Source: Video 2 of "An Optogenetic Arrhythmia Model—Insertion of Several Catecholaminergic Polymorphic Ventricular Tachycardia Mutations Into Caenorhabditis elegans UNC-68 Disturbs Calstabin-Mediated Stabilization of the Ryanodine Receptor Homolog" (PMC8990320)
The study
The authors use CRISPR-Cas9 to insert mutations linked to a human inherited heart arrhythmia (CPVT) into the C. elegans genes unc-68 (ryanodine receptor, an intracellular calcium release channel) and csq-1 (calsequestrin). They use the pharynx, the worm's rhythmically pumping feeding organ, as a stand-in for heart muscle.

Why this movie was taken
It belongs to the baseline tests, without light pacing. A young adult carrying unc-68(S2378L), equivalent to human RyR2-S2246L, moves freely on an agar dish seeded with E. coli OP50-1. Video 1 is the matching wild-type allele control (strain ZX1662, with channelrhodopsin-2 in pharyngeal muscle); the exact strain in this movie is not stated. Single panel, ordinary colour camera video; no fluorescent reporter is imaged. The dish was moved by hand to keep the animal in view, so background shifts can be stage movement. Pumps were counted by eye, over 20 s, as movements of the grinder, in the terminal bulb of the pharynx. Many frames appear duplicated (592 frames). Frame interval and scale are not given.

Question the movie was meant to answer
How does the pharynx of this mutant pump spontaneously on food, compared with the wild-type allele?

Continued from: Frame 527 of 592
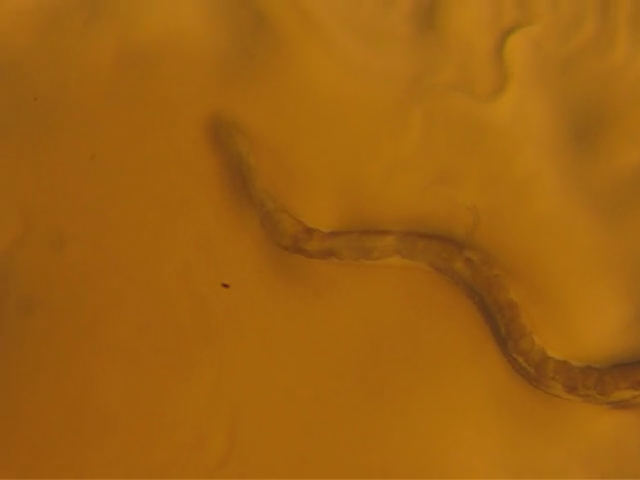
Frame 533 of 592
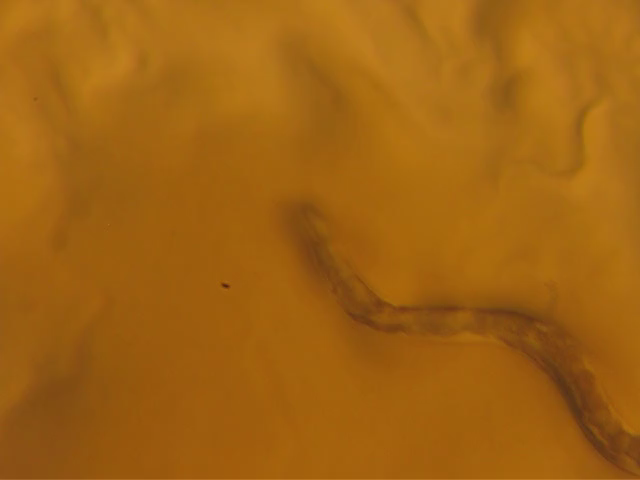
The worm's forward crawl nearly stalls over this short interval. The neck, trunk bends and small squiggly mark shift together as the dish moves, and the pale gut patch behind the neck gains at most a small fraction of a body width on that mark. No new wave enters the trunk. The half-wave I thought was starting at the nose therefore has not developed yet: the head keeps much the same lean, so its neck muscles probably hold their present balance. The head looks slightly shorter, which tilt or defocus could explain as easily as muscle shortening.

The trunk and oocyte borders blur and partly recover through refocusing. During this, pale and dark lengthwise streaks become clearer in the head and neck. They could mark the edges of the pharynx or the fluid-filled spaces beside it. They persist without a repeated opening or grinder stroke that can be separated from the focus change, so S2378L pumping remains unread.

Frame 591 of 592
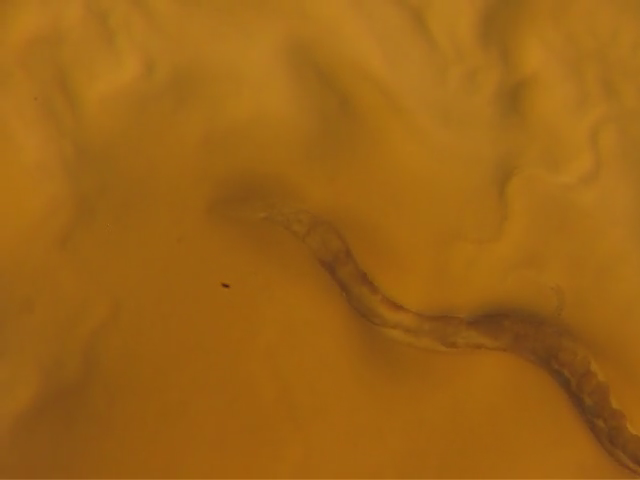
The worm resumes forward crawling, and the half-wave that had stalled at its head now develops. The nose swings over first, fading as it probably tilts out of focus. The front of the neck then turns the same way while the older bend behind it stays with the substrate. Motor circuits are probably recruiting neck muscle on the new inner side and relaxing the opposing set. The neck gains more than a body width on the squiggly mark, mostly later in the interval.

As the neck sharpens and rotates, a rounded, pale-rimmed body with a dark centre comes into view just ahead of the transverse line. This is the best view yet of the probable terminal bulb and its grinder. The pale region between the line and the darker intestine is then the first gut segment, and the narrower part ahead of the bulb the isthmus.

The bulb turns with the neck, so its changing pattern cannot be separated from rotation, and the grinder is clear only in the last few frames. The mutant clearly crawls, yet no grinder stroke can be counted here and the rate and regularity of S2378L pumping remain unmeasured.

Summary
The worm combines two largely separate motor systems. The pharynx pumps food through muscle action potentials, with calcium entering mainly through EGL-19 and UNC-68 able to add store calcium. Body-wall muscle, which also uses UNC-68, bends the animal as motor neurons excite one side and relax the other.

Body-wall muscle was active throughout. The mutant swung its head while creeping forward (frames 1–149), made a sustained neck bend (149–191), paused briefly, then crawled forward (by 245). It mostly stayed in place from about 245 to 339 while its head hooked, reversed and held its bend. Slow crawling restarted during 339–391, nearly stalled at 411, and accelerated during 411–485. Head bends then passed into the neck (485–527 and, after a stall at 533, by 591). Tissue slid through bends that stayed with the substrate, even as the dish moved.

The pharynx was legible only in parts. The sharp transverse line is probably the front of the intestine; the terminal bulb lies just ahead of it, with the grinder as a dark central spot (clear around 118–163, 312–326, 394–456 and 590–592). In those stretches the spot drifted with the neck but made no regular stroke.

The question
The frames answer it only in part. In the wild-type control the grinder strokes steadily, about once every five to six frames (about 0.18 strokes per frame throughout the stretch measured, frames 1–367). Followed in the same way, the mutant's grinder shows no rhythm of that rate and size in the two longest clear stretches (118–163 and 411–456), nor any by eye in the shorter ones. So this animal was probably not pumping at the control's pace in those moments. A whole-movie rate cannot be given: the bulb is blurred or turning much of the time, weak, slow or isolated strokes could be missed, and the frame interval is unknown. Nor can the cause be assigned to S2378L from one animal. In other work, deleting unc-68 lowers pumping on food by only about a third, and other CPVT-type point mutants pump normally on food [PMC5727474], whereas wild-type worms without food spend much of their time in long pauses [PMC5296638]. A behavioural pause, for instance where bacteria are thin, is therefore a real alternative. Crawling shows working body-wall muscle, not normal pharyngeal rhythm.

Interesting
1. The grinder stayed still while the head explored and the body crept (312–326 and 411–456). This could be a feeding pause during exploration, reduced excitability of the mutant pharynx, or strokes too small to resolve. I am fairly sure that a control-like rhythm is absent in 411–456, but not of its cause. Higher-magnification video or electrical recording of mutant and control worms, on dense food and with serotonin, would separate these.

2. The head kept bending while the trunk stayed still (frames 245–339). This could be local food exploration, with head circuits active without a propagating wave. I am fairly sure of the separation, but not of any link to S2378L. Tracking head angle and midbody speed in mutant and matched control worms on and off food would test this.

3. Closely packed compartments sat in single file mid-body (frames 245, 411 and 591). They are probably proximal oocytes; stacking might reflect slow ovulation, but a normal young adult could look similar, and embryos or gut folds remain possible. My confidence is moderate for oocytes and low for delay. DIC imaging, ovulation timing and brood counts against control would test it.

